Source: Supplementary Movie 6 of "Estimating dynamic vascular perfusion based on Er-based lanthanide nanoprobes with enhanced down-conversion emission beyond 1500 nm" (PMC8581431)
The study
The authors make an erbium-based nanoparticle probe (Er-DCNPs) that emits near 1530 nm (NIR-IIb window) under 808 nm light, inject it into the blood of living mice, and test whether it can be used to image vessels and follow blood flow in models of peripheral artery disease.

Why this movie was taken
It belongs to the hindlimb ischemia and reperfusion tests. The femoral artery and vein of a mouse were closed with a hemostatic clip, here for 40 min (another group was clipped for 1.5 h). The probe was injected intravenously, and the clip was later removed to observe the limb. Single grayscale view of the hindlimb, 640 × 512 pixels, InGaAs camera; brighter means more probe signal. Exposure 300 ms; the frame interval and scale are not stated, and no clock or labels are printed. The mouse strain is not stated for this movie.

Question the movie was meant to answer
After a 40 min clipping, does probe signal in the limb vessels change when the clip is removed, and if so where and how soon?

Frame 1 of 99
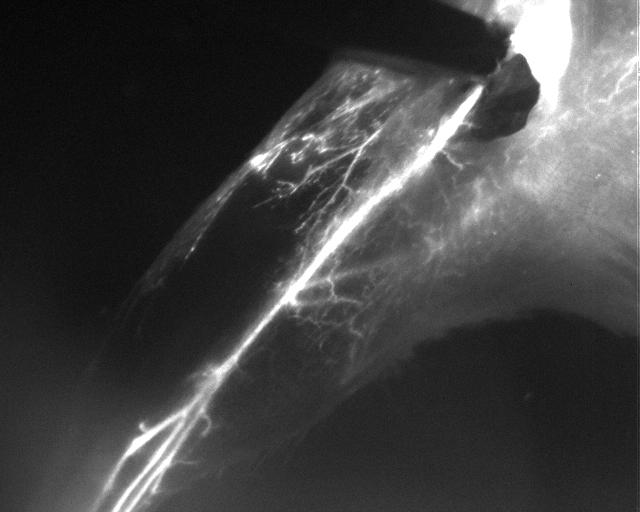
This is the arterial supply and venous drainage of a living mouse hindlimb. The femoral artery normally carries blood down the thigh, side branches feed muscle and skin, and the femoral vein returns it alongside. The probe circulates in plasma, so brightness reports how much probe-filled blood lies in a vessel, not how fast it moves. Clipping both vessels for 40 min removes the main inflow and outflow, leaving the limb dependent on collaterals. Releasing the clip asks whether the vessels reopen and how quickly blood returns to the trunk and its branches.

The clip appears to be still in place: its opaque jaws cross the vessels at the top of the thigh, beside a saturated region on the body side. Yet the limb is not empty of probe. The main bundle is bright from just below the jaws to where it splits into several vessels in the lower leg, and fine muscle or skin branches are filled, while much of the tissue between them stays dark. Probe probably arrived through collaterals, although incomplete closure or filling before clipping could look the same. One still cannot distinguish flowing from trapped blood, and artery and vein are not resolved in the thigh.

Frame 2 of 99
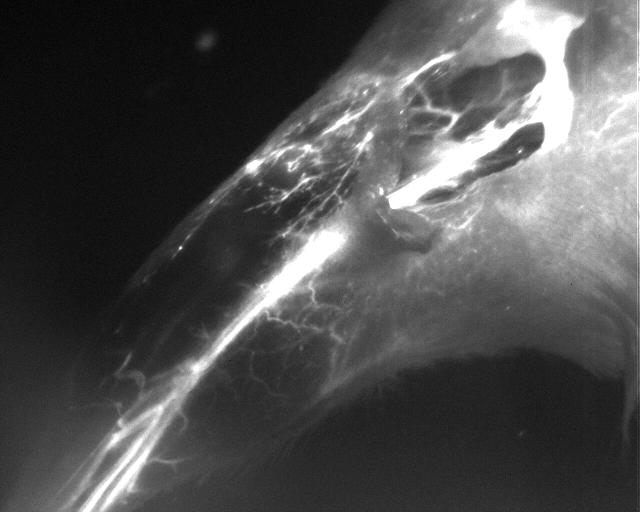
The clip has been removed, which takes away the external block on the femoral artery and vein. In the opened groin, a saturated vessel segment now runs from the body side to the distal wound edge, and finer branches cross the darker exposed muscle. This shows that probe-filled blood occupies the upper segment, but not that it is flowing, and the clip hid this area before. The saturated rim of the wound may include leaked or pooled blood.

The segment stops abruptly at the wound edge, and the thigh bundle resumes beyond a dim gap with a broad, blurred upper end. Folded skin probably covers and scatters the signal there, but spasm or a clot at the clamped site would also leave a gap. The lower-leg vessels were already filled and remain so. The limb was also moved, so the bundle's wider look is weak evidence of reperfusion.

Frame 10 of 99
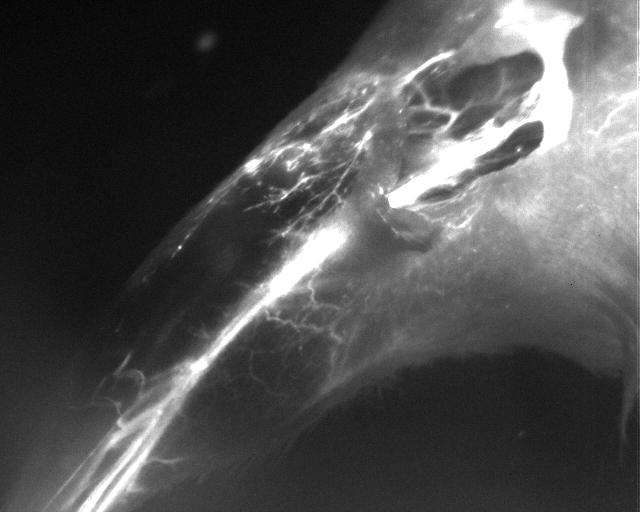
Blood is already being redistributed in the limb over these frames, but no front of new signal moves from the groin toward the foot. The place where the main bundle divides brightens steadily, by about a tenth, so it is probably gaining probe-filled blood. At the same time a short hooked twig on the inner side of the lower leg, clearly filled at the start, fades smoothly until it is hard to see, while the tissue beside it keeps its brightness.

Release of the clip also reopens the femoral vein, so one guess is that pressure in the limb's veins falls and small tributaries drain or narrow. Blood with little probe, washed out of the ischaemic tissue, could also replace what the twig held. A slight tilt of the lower leg could hide a thin vessel, but the fading is gradual and the leg moves by less than one vessel width.

The fine branches of thigh skin and muscle keep the same pattern and nearly the same brightness, and body-wall skin is steady. The dim gap beyond the wound also persists, and saturation hides changes in the trunk. Persistent spasm or a clot at the clamped site therefore remains possible, with collaterals feeding the vessels below.

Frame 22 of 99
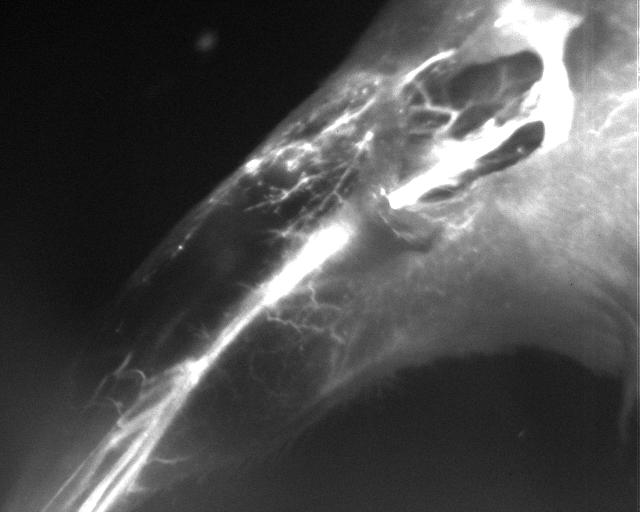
The limb keeps gaining labelled blood slowly at both ends of the thigh bundle. The branch point brightens by about another tenth, and so does the blurred upper end beside the dim gap, much of it within a few frames near the end of the interval. The unsaturated thigh branches keep their pattern, body-wall skin is steady, and no front crosses the gap. Around the outer side of the lower leg, a looping vessel that looked broad is reduced to one thin bright line. Probably a wider vein beside a narrow artery is losing labelled blood, as the inner twig did earlier.

In the last frame the groin and upper-thigh vessels blur strongly and the lower leg only slightly, so this is probably a breath or twitch smeared by the 300 ms exposure, not vessel dilation.

In other limbs, release after ischaemia often brings reactive hyperaemia; in human skin it runs mainly through sensory-nerve reflexes and endothelial hyperpolarising factors (PMC7790538). The outer muscle stays dark here, so a large rise in its blood content is not visible, though deep muscle may be hidden. The probe-filled area in the wound does not visibly spread either, which argues against brisk bleeding, although saturation could mask slow leakage.

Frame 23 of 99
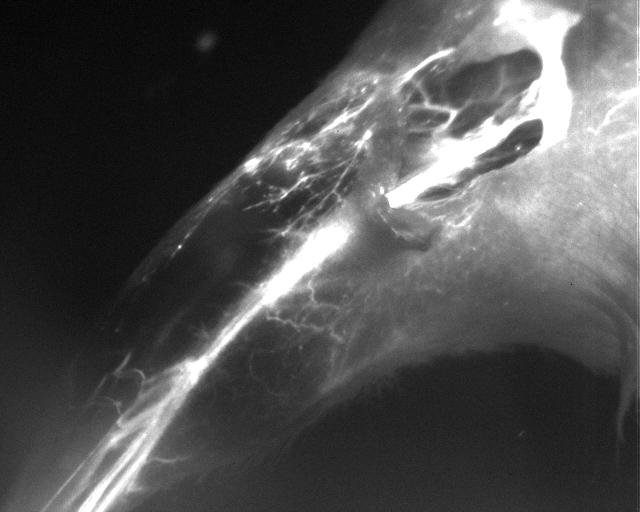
The limb's blood content does not visibly change in this single step; what moves is the body wall. The vessels crossing the exposed groin muscle and the fine upper-thigh branches return to narrow, crisp lines within one frame, and the wound edge shifts slightly. Arterioles relaxing or constricting would probably not reverse together this abruptly, so this supports a breath or twitch smearing the previous exposure. The change is strongest near the groin and slight in the lower leg, as expected if the body wall pulls on the trunk end of the limb.

With the groin sharp again, the saturated segment still ends abruptly at the wound edge, with only small bright points just beyond it, and the dim gap before the thigh bundle has not filled. Covering skin, spasm or a clot all remain possible. The slow gain at the branch point has been kept through the movement, so it does not depend on the blurred frame, but it still cannot show which route feeds the bundle.

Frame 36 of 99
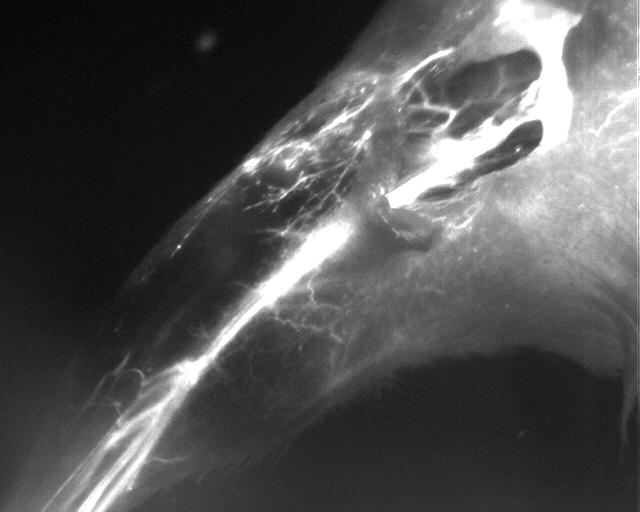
The thigh's main vessels continue to gain probe-filled blood, and the gain is now easy to see. Between the wound and the branch point the bundle becomes brighter and its bright core broader; the branch point gains roughly another 8%, and the outer strands of the lower leg also brighten. Inflow through the reopened artery, stronger collateral supply or venous filling could each do this. The lower thigh bundle shows two parallel strands, probably artery and vein, although brightness alone cannot tell which is which.

Small vessels do the opposite. The fine network on the inner side of the limb, visible since the clip came off, loses contrast, and the broad channel of the loop on the outer lower leg keeps fading beside its thin bright companion. Labelled blood therefore seems to leave some small vessels, probably veins, while it gathers in the trunk, although a small change in limb angle could also weaken thin vessels.

Body-wall skin rises by only about 1%, so a general change in illumination does not explain the bundle's gain well. A second strong blur near the groin passes within one frame, as before. No front travels down the limb, the gap remains dim, and the outer muscle stays dark, so strong hyperaemia is still not visible.

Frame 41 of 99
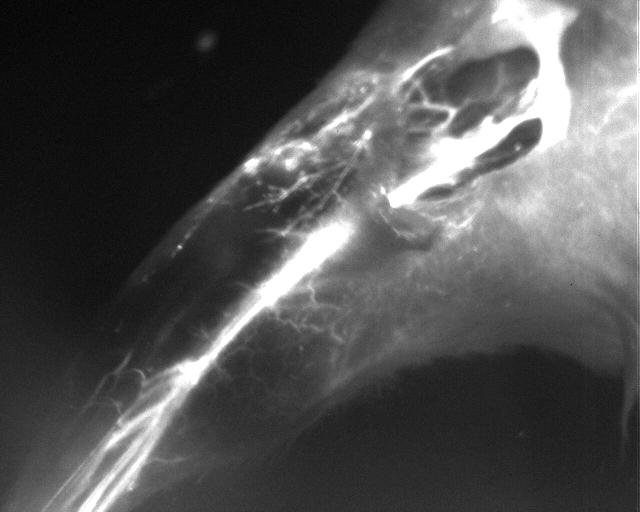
The limb's vessels gain only a little more probe-filled blood over these few frames, and the animal probably takes another breath or twitches in the last one. The skin vessels and fine texture on the body side stay crisp until then and soften together in one step, as do the small vessels crossing the groin muscle. The lower-leg vessels remain nearly sharp. That gradient from trunk to foot fits the body wall pulling on the upper thigh, and vessel dilation would not erase skin texture as well.

The gain at the branch point and in the outer lower-leg strands continues slowly and does not reverse. Over so short an interval it amounts to one or two per cent, close to the change in body-wall skin, so this step adds little to the case for refilling.

The loop on the outer lower leg is now reduced largely to its thin bright line, with its wider channel nearly empty of probe. An artery that keeps its labelled blood beside a vein that has lost it would look like this. The dim gap beyond the wound stays unfilled and the muscle stays dark, so a persistent block with collateral filling below it remains possible.

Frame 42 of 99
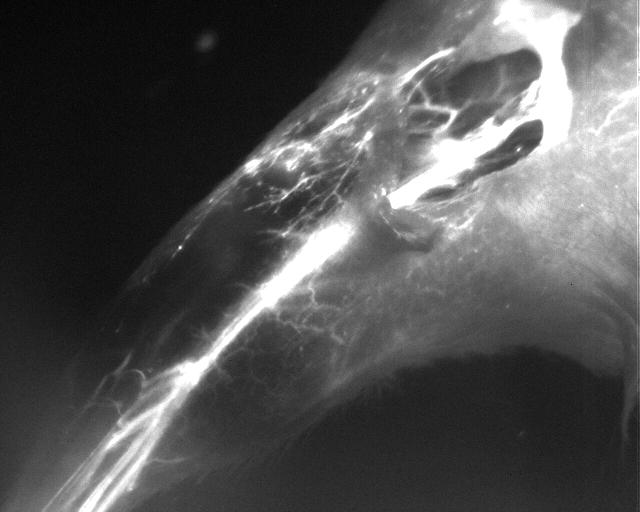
The body wall comes back to rest, but the limb settles in a slightly different position, so small changes in brightness across this step should not be read as blood flow. The body-side skin vessels, the thin vessels over the exposed groin muscle and the fine upper-thigh branches all sharpen together in one step, while the lower-leg vessels barely change. This is the same one-frame recovery seen after the earlier blurs, so it supports a breath or a brief twitch. Arteriolar tone is unlikely to reverse this fast in skin and muscle at once.

The upper end of the thigh bundle is a few per cent brighter than before the movement, and the fine vessels on the inner side of the limb regain some contrast at once. Because both come with the small shift, a new limb angle probably explains part of them, and limb angle may also have contributed to the earlier weakening of those small vessels. A squeeze of venous blood by the movement is possible.

The saturated groin segment still ends at the wound edge, with only small bright points beyond it, so the movement did not push visible new blood across the dim gap. That does not separate a blocked vessel from one hidden under skin.

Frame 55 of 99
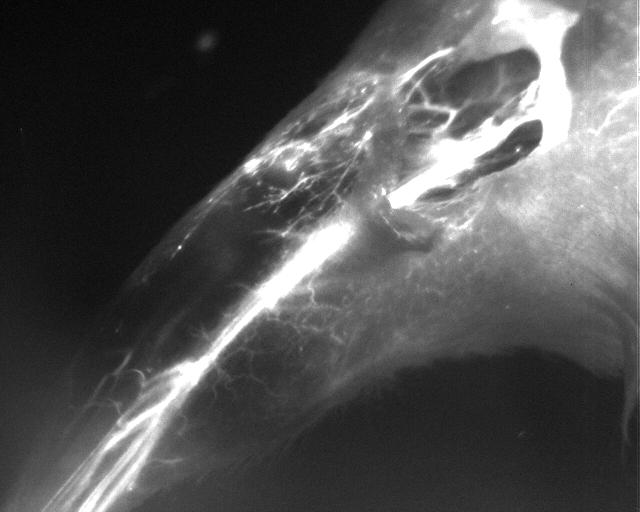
Small vessels on the inner side of the limb are taking up probe-filled blood again. The fine branching network beside the point where the bundle divides strengthens gradually and stays visible, and the short hooked twig on the lower leg, which had faded soon after the clip came off, slowly reappears. The branch point and the outer strands of the lower leg brighten by a further 4 to 5%, and the vessel cluster on the outer thigh does too.

Unlike a breath, this change is slow and sustained, and the limb holds almost still. Body-wall skin, outside the clipped territory, changes by less than about 1%, so a general rise in light or in blood probe content does not explain it well. Probably pressure below the clamped site has risen, or local arterioles have relaxed, so that narrow branches fill again. Venous back-filling is also possible, and a slight rotation of the lower limb remains an alternative for the thinnest vessels.

The gap beyond the wound stays dim and no front crosses it, so the source could be the reopened artery or collaterals. The outer muscle shows only a slight extra haze, some of it probably light scattered from the brighter vessels, and no broad flush.

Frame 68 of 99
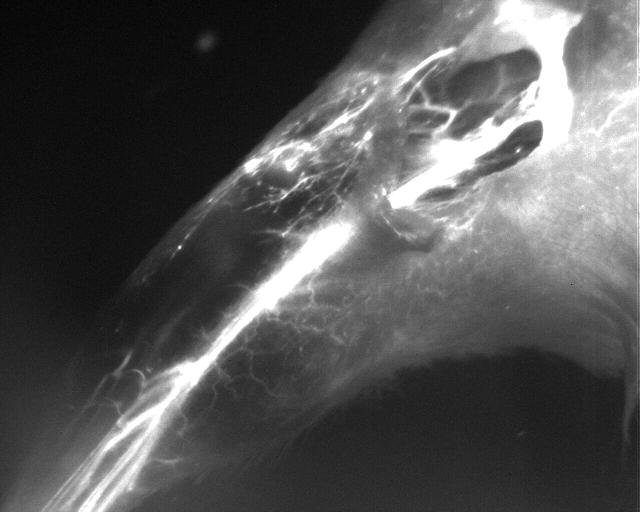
The small vessels on the inner side of the limb, beside the point where the main bundle divides, keep gaining probe-filled blood. Their thin branches become brighter and can be followed further from the bundle, and the hooked lower-leg twig strengthens too. The rise is gradual and sustained, while the tissue between the branches gains only a faint haze. This fits narrow branches filling as pressure rises or arteriolar tone falls, without obvious leakage of probe from their walls.

The refilling is not confined to the inner side. The outer strands of the lower leg brighten by about 4%, as does the outer thigh cluster, and signal starts to return at the outer end of the loop whose wide channel had emptied, furthest from the main bundle.

Skin on the body side also brightens slowly, by about 2%, although it lies outside the clipped territory. A systemic rise in skin blood flow or a shift in illumination could contribute that much to every region. The limb vessels gain more than this and on both sides, so a simple rotation, which should brighten one side and dim the other, explains them poorly.

The gap beyond the wound remains dim, so the supply route is still unresolved. The muscle shows no broad flush.

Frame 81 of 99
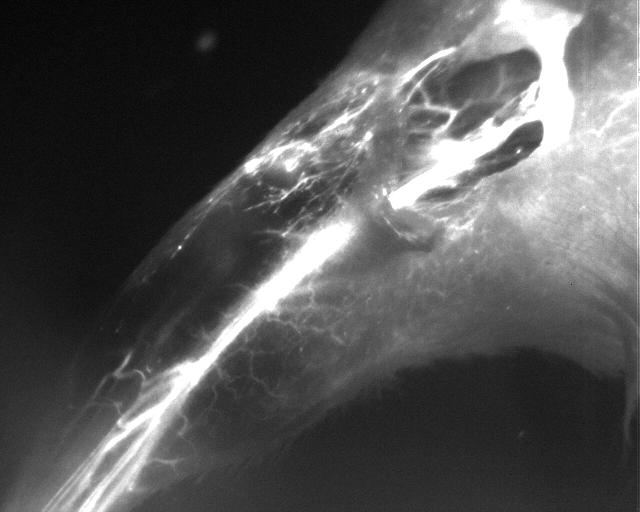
Labelled blood is now moving back into the loop on the outer side of the lower leg, and it advances as a slow front. The wide channel that had emptied fills first at the end away from the main bundle, and the bright part then extends along it toward the bundle, reaching about half way to the bend. A wide vessel filling toward the trunk beside a thin line that never lost its signal fits a vein returning blood toward the main vein, with an artery beside it. This is the first directed filling in the limb and is difficult to explain by illumination or limb angle, although the vessel types are a guess.

The inner-limb network is only a little brighter, while the hooked twig keeps strengthening. The tissue between the inner-thigh branches looks slightly hazier. Capillaries too fine to resolve may be filling there. Slow probe leakage through vessel walls stressed by ischaemia could also give a haze, although no cloud spreads from any one branch. Body-wall skin rises by only about 1%.

One brief blur late in the interval is strongest in the lower leg and slight near the groin, so it is probably a twitch of the limb itself, not a breath. The gap beyond the wound remains dim and no front comes from the groin, so the arterial route is still unresolved.

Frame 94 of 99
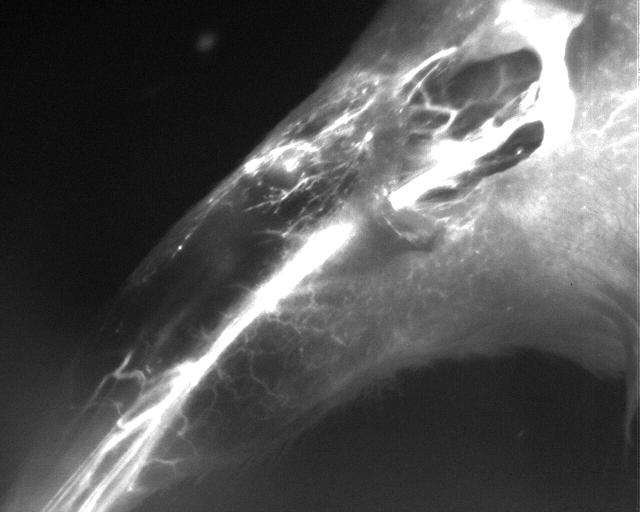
Probe-filled blood completes most of its passage through the loop on the outer lower leg, now the strongest gain in the limb. The front rounds the bend and turns down toward the main bundle, so the wide channel and its thin companion lie side by side as a double line. Filling of one channel in one direction, over many frames, is evidence that blood is moving in this vessel. It probably is a small vein draining into the trunk, but its slow advance says nothing about flow in the femoral artery.

The hooked inner twig continues to brighten and a finer branch extends from it, while the inner-thigh network and the branch point have nearly levelled off. Fine vessels therefore still gain at the lower leg after those nearer the thigh have settled.

Body-wall skin brightens diffusely by about 2%, and its resolved vessels do not clearly widen. It also shifts slightly, so it is probably settling into a new angle and some of its gain may be optical. A general rise in skin blood flow, perhaps from warming or changing anaesthetic depth, is possible too.

The groin segment still ends at the wound edge, the gap beyond it stays dim, and the outer thigh muscle remains dark apart from a slight haze. No strong hyperaemia is visible.

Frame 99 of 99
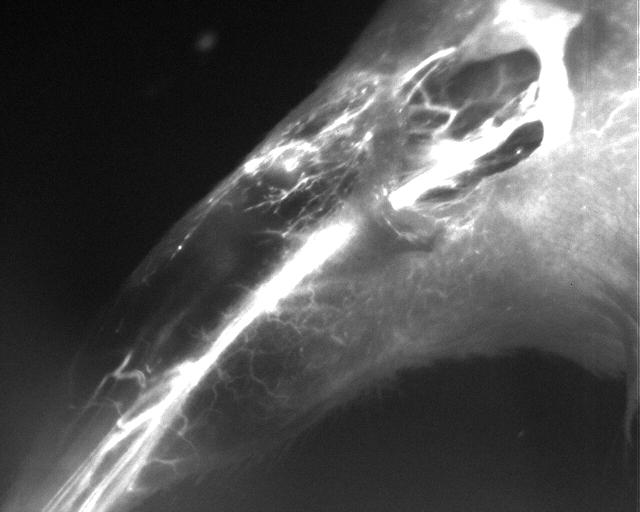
Most of the limb ends the movie in a nearly steady state, but small lower-leg vessels are still filling. The thigh bundle and the inner-thigh network keep the brightness they had reached, and body-wall skin no longer brightens. The loop on the outer lower leg continues to gain signal where it turns down toward the main bundle, and the hooked inner twig strengthens slightly, so this slow return of labelled blood is unfinished.

Over the whole recording, the main vessels were already filled when the clip came off, yet the limb changed in two ways. Labelled blood built up in the bundle and its branch point from the first frames, and the branch point ended nearly half as bright again. Some small lower-leg vessels first lost signal and then refilled, one of them by a front moving toward the trunk. Body-wall skin gained only about 6%, so a general change in light or probe content cannot account for most of this.

Partial reperfusion is therefore likely, but the supply route is not shown. No front crossed the dim gap, and no strong hyperaemia appeared in the muscle. Testing flow in the femoral artery itself would need a fresh probe bolus, timed as it travels down the limb.

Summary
The femoral artery normally supplies the hindlimb and the femoral vein drains it. When both are clipped, the limb depends on collaterals. The probe reports how much labelled blood a vessel holds, not its speed. The frame interval is not given, so times are frame numbers.

In frame 1 the clip is in place, yet the thigh bundle, lower-leg vessels and many fine branches already contain probe. By frame 2 the clip is gone and the limb has been repositioned. The groin segment is saturated but ends at the wound edge, and a dim gap separates it from the thigh bundle throughout. From frame 2 the bundle's branch point brightens steadily, reaching half of its nearly 50% gain by about frame 23. Meanwhile some small vessels lose signal: a hooked inner twig fades by frame 10, and the wide channel of a loop on the outer lower leg empties by about frame 40. The inner-limb network and the twig then strengthen from about frame 42, and the loop refills between about frames 60 and 99. Brief blurs, strongest near the groin at frames 22, 34 and 41, probably reflect breathing or twitches; one at frame 78 is mainly in the lower leg. The outer muscle stays dark apart from a haze that may be partly scattered light. Body-wall skin brightens by only about 6%.

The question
The movie answers this partly. Signal in the main vessels does not surge after release: frame 1 shows them already filled, and no front travels down from the groin. A gradual gain nevertheless starts at once in the bundle and its branch point (compare frames 2, 21 and 42), and small lower-leg vessels empty and then refill (compare frames 2, 15, 68 and 99). Body-wall skin changes far less, so illumination or blood probe content does not explain most of it, although a small shift of limb angle, as at frame 41, contributes to some steps. Partial reperfusion is likely; restored flow through the femoral artery is not demonstrated, because collaterals could feed the same vessels. There is no stretch of steady recording before release, the limb moved between frames 1 and 2, and saturation hides gains in the trunk. Delay in seconds cannot be given. In another mouse study with the same kind of clip, signal reached the far site 0.28 min after release following 1 h of clipping and 18.67 min following 8 h (PMC7303218).

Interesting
1. The limb holds probe below the closed clip in frame 1. Collaterals may keep it supplied, although a leaky clip or filling before closure is possible. I am sure of the filling, unsure of the route. Injecting during verified occlusion and timing arrival at each branch would test this.

2. The loop on the outer lower leg has a thin line that keeps its signal and a wider channel that loses it and then refills. The refilling front moves toward the main bundle in about 15 frames (75 to 90). The wide channel is probably a vein: opening the femoral vein may drain it, or blood with little probe may wash out of ischaemic tissue before labelled blood returns. Confidence in the front is high, in the vessel type and cause moderate to low. Labelling arteries and veins separately, measuring venous pressure and repeating with only one vessel clipped would separate these.

3. The groin segment ends abruptly and no vessel becomes visible across the gap, which brightens only slightly. Covering skin is the likeliest cause, but spasm or a clot at the clamped site could look the same. Confidence in any cause is low. Retracting the skin, a second probe bolus, Doppler ultrasound and vessel histology would distinguish them.

